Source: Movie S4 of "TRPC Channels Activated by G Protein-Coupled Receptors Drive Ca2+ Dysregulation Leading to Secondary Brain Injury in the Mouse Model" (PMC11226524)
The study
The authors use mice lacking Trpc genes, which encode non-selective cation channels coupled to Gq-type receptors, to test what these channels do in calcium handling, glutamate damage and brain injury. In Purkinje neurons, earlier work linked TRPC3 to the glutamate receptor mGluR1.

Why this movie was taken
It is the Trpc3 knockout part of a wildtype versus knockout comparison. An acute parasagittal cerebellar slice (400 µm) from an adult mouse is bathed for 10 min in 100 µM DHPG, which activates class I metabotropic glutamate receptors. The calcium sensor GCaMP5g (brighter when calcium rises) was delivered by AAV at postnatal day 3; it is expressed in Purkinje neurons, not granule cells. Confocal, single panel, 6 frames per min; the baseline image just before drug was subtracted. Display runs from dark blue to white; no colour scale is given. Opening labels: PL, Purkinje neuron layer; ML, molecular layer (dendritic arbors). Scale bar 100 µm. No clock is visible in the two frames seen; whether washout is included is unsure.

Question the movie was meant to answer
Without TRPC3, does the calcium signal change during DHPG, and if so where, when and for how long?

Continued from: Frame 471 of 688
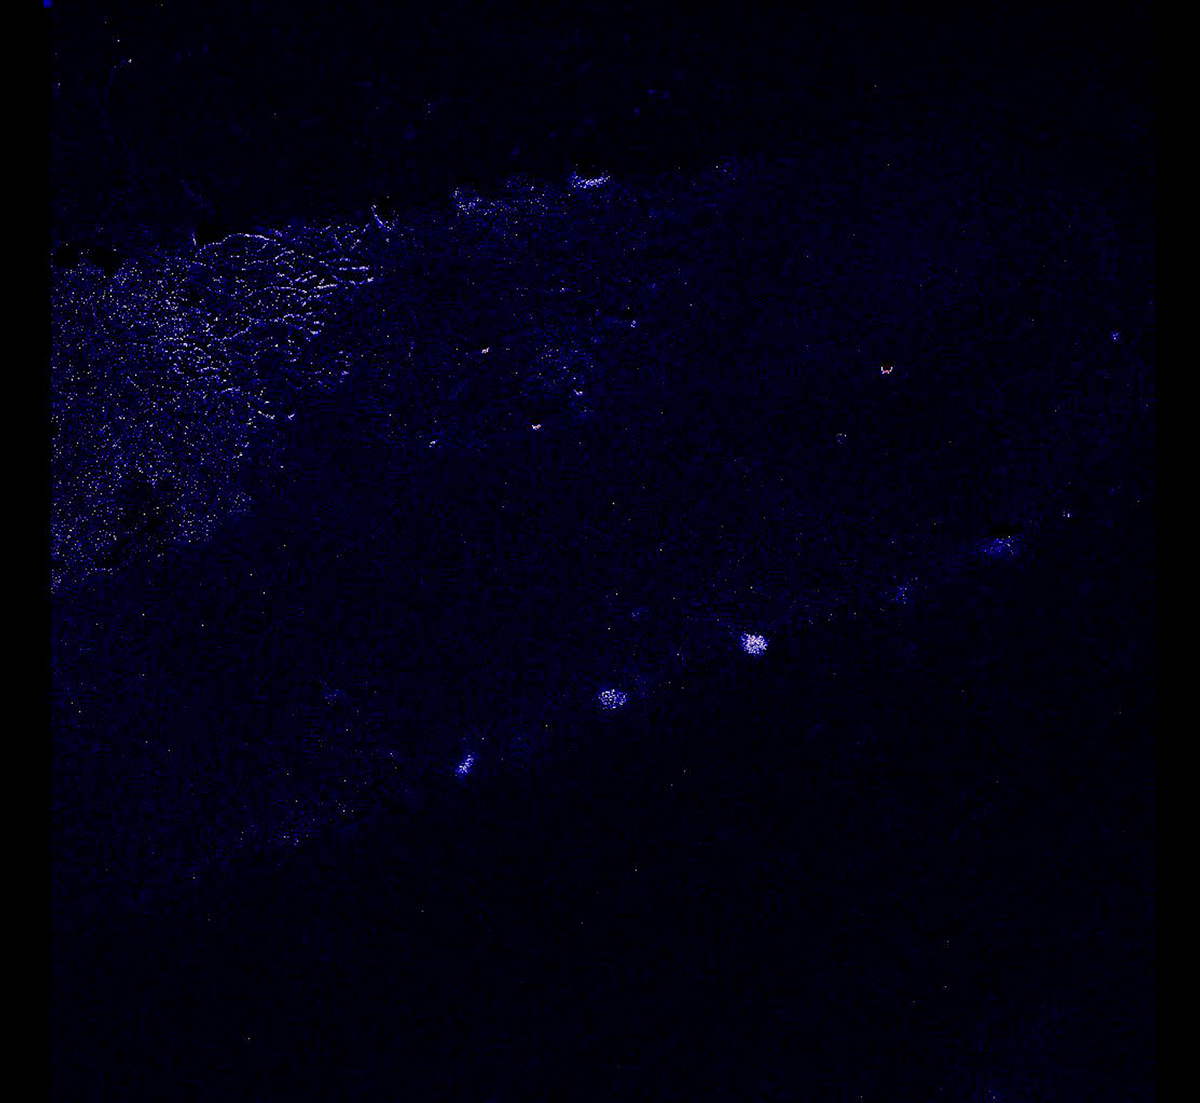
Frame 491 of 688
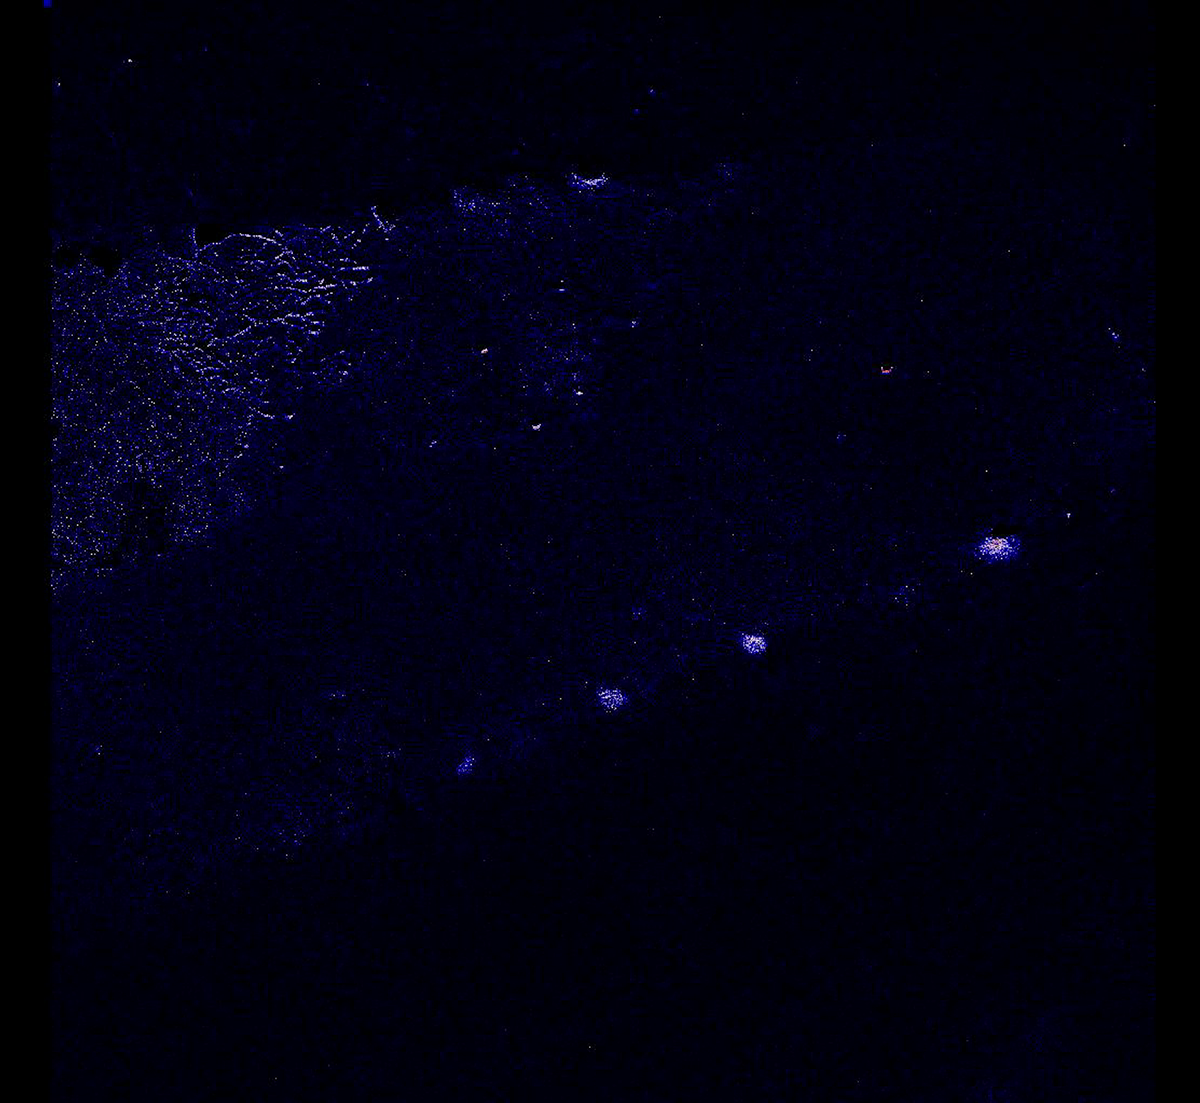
Another Purkinje neuron is taking over as the most active cell. The body farther along the bend, which had only just appeared, jumps in calcium at one acquisition and again at the next, about 10 s apart, and becomes the brightest in its row. Its rise looks largely real: it is far too fast for slice drift, and its neighbours stay in place. The dark cap on its molecular-layer side lies where the black-cored soma was, so the newly lit body is either the rest of that cell, with the cap blanked by baseline saturation, or a neighbour just behind it. If it is the same cell, it has responded twice, about four minutes apart.

The other somata keep their own courses. The farthest from the bend continues to fade, the long-active cell holds, and the bright cell between it and the bend dims only slightly. A stepwise rise over about 20 s fits accumulating IP3-driven release or intensifying firing, which GCaMP cannot separate.

Nearly 7 min into DHPG without TRPC3, strong somatic responses are thus still starting. No dendritic tree fills alongside the newly active soma, while the weak mid-to-distal patch in the strongly expressing cluster persists.

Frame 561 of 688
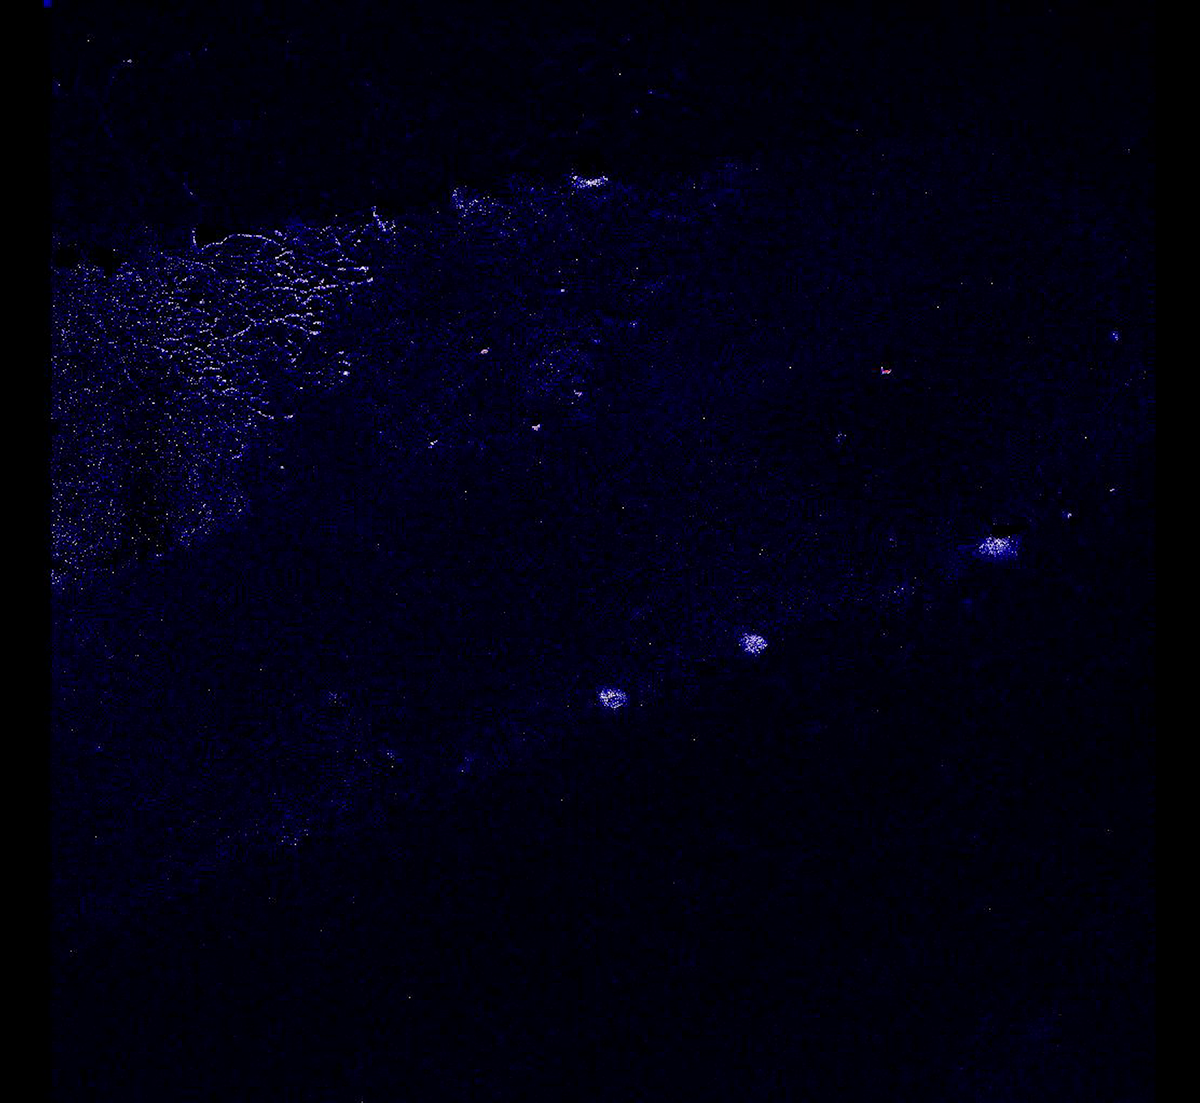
Calcium activity has narrowed to three Purkinje cell bodies in the opposite row that hold a sustained rise, while no new cell is clearly recruited. The soma farthest from the bend finishes its decline in about 40 s and ends near background. The newly recruited cell eases from its early peak but stays high for over a minute, its nearest active neighbour away from the bend dips slightly and recovers, and the long-active cell even strengthens slightly, about four minutes after its onset. My earlier reading that most rises last tens of seconds therefore fits only some cells. Plateaus this long need continuing calcium supply, probably firing-driven entry or store release sustained by refilling, without TRPC3.

In the strongly expressing arbors, the weak dendritic patch subsides and the dark patch lengthens along the radial direction of the dendrites. A local fall below baseline is possible, but sharper branch outlines and upper-row soma rims suggest continuing drift. Near minute 8, the molecular layer shows no general rise.

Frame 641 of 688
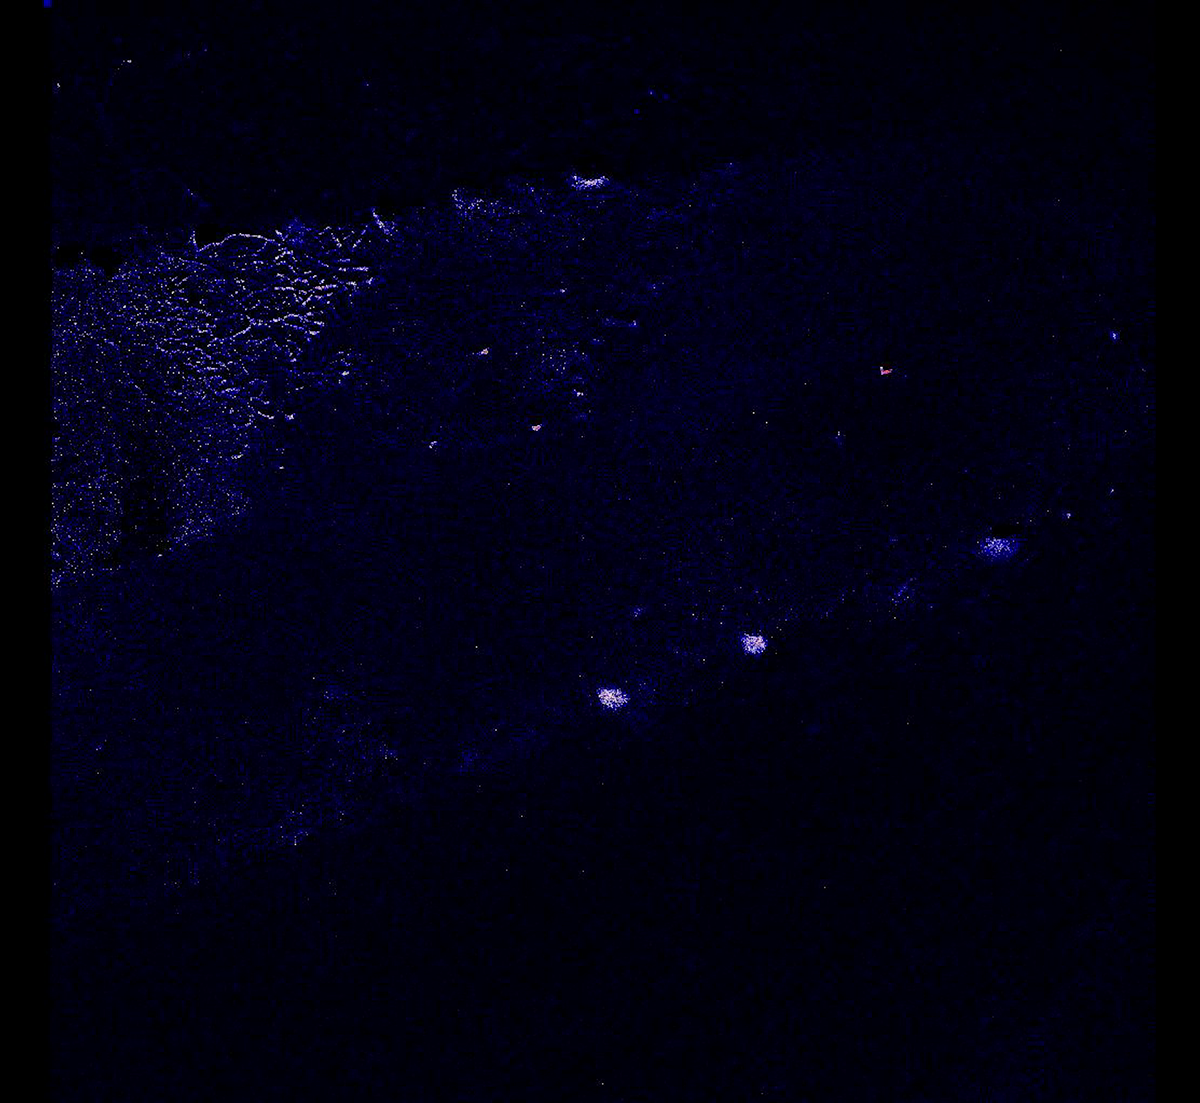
The three active Purkinje cell bodies in the opposite row have stopped sharing a common plateau. The most recently recruited one loses calcium gradually over the first 40 s or so, then settles at a weaker but still raised level. Its neighbour away from the bend holds or strengthens slightly. The long-active soma climbs further, most clearly in the last image, more than five minutes after its onset. Opposite courses in one row argue against a general focus or drug change.

In the fading cell, extrusion and store reuptake have probably gained on supply. In the climbing cell, firing-driven entry or store release still outpaces them, although poor calcium control in a damaged slice neuron could also give a long, rising load.

Branch outlines in the strongly expressing arbors sharpen in place and the dark patch remains, as continuing drift predicts. By this timing, just past minute 9, no additional soma clearly joins, and no general dendritic rise has appeared without TRPC3.

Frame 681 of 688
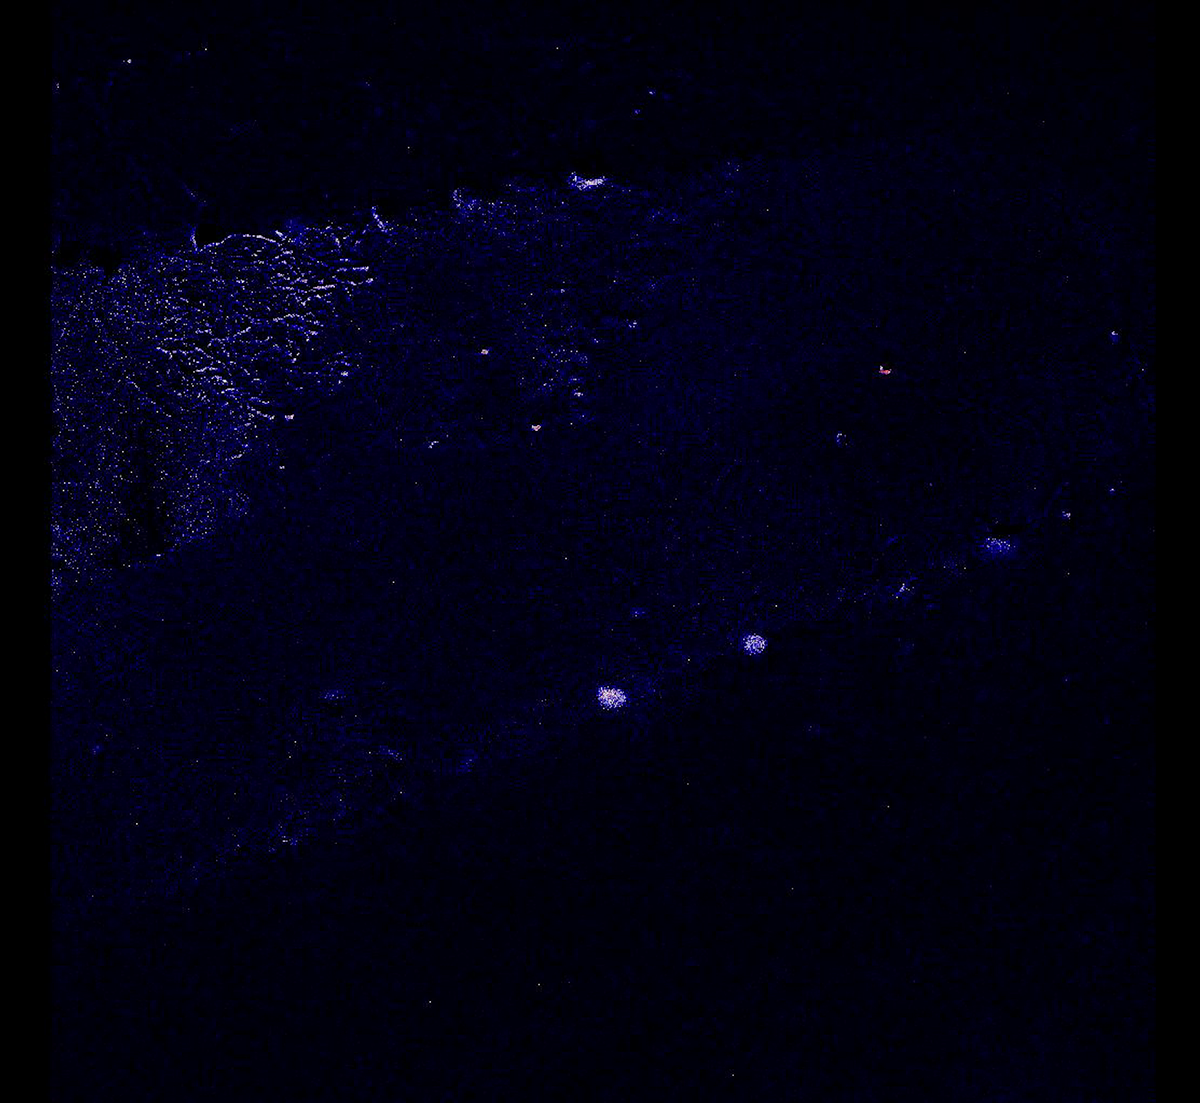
Without TRPC3, somatic calcium is now slowly subsiding in some Purkinje neurons but persists in one. The most recently recruited soma weakens further over about 40 s and its neighbour away from the bend eases slightly, while the long-active cell stays brightest, more than six minutes after its onset. That cell keeps the higher level it reached at its last jump, so the jump was a lasting step up, with fluctuation around it. Supply there still matches extrusion, through firing-driven entry, store release or poor calcium control in a damaged cell.

The strongly expressing arbors keep the same branch outlines and dark patch; drift explains the outlines best, and local calcium below baseline remains possible for the patch. Near minute 10, the record shows early dendritic transients, including a dim spread along one row, then staggered somatic rises of varied length, but no bright, general molecular-layer rise. TRPC3 is therefore not needed for these signals; whether it normally supplies a broad dendritic response requires the wildtype movie. Saturated somata could hide further activity, and no washout is evident.

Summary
Purkinje neurons carry mGluR1, which through Gq and phospholipase C releases IP3-sensitive calcium stores and opens TRPC3, the channel for its slow current (PMC6116156). DHPG drives this receptor directly, and GCaMP5g reports calcium above a subtracted baseline. After the title, 60 images are each held for ten playback frames, giving 10 min at 10 s per image. The title picture matches the image near frame 331, not a resting state.

For about 2 min the neurons stayed quiet. Dendrites then rose in two separate places (frame 231, about 2.3 min): patches in a strongly expressing cluster, and a dim, fan-shaped glow that moved along the opposite row by about 100 µm in a minute as somata there lit (frames 231–291). Both faded by about 3.7 min. Three distant sites peaked together at 4 min (frame 331), several somata in one row jumped near 5.3 min (frame 411) and then diverged, and another became most active near 6.5 min (frame 491). A weak cluster patch returned at about 6–7 min. One soma stayed raised for more than six minutes, to the end. Supply there must have matched extrusion, probably through firing-driven entry or store release.

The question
Yes, the response changes, judged against the companion wildtype movie. There, a row of somata rises almost together: the main group reaches half of its peak at about 1.0–1.3 min, then mostly falls to a third or less, while branches in the molecular layer grow brighter to the end. Without TRPC3, the first signal comes at about 2.3 min, and the main somata reach half-peak scattered between 3.8 and 6.5 min (frames 321–481), lasting tens of seconds to more than six minutes. Dendritic signals are brief and local or dim (frames 231–311), and no bright general dendritic rise appears. TRPC3 is therefore not required for these signals. Its loss goes with a weaker, later, scattered response lacking a sustained dendritic part, as the authors' legends also state. In other work IP3-driven release survives loss of TRPC3 (PMC5444899), which fits, but this movie cannot separate entry from release despite the title's "Ca2+ entry". This is one slice each; expression and drug arrival may differ, slow movement can sharpen branch outlines in subtracted images, spontaneous firing is not excluded, and saturated somata could hide activity. No washout is evident.

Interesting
1. Somata hold calcium for minutes without visible filling of their dendrites, and neighbours differ in duration; one soma near the bend rises repeatedly (frames 321, 411, 451). This could mean sustained firing, local store release, differing IP3 receptor or store content, or poor calcium control in damaged cells. The observation is fairly sure; the cause is not. Cell-attached recording with tetrodotoxin, store depletion and a viability dye would separate these.

2. The dim dendritic glow travels along one row at about 1.6 µm per second, with somata lighting along the way (frames 231–291). DHPG may be reaching cells in turn, or a diffusible signal may recruit them. The spread is fairly sure, its cause open. Co-perfusing a dye with DHPG, or uncaging an agonist everywhere at once, would tell.

3. The dark patch in the strongly expressing arbors (frames 471, 681) lies mostly just distal to the strip active at frame 231, on the same radial line, and overlaps it only partly. Its site brightened slightly with that event, then its displayed signal fell to about 40% of the early level. Calcium may have dropped below baseline through strong extrusion, but drift sharpens branches nearby, so confidence is low. Raw images and a calcium-insensitive co-label would tell.

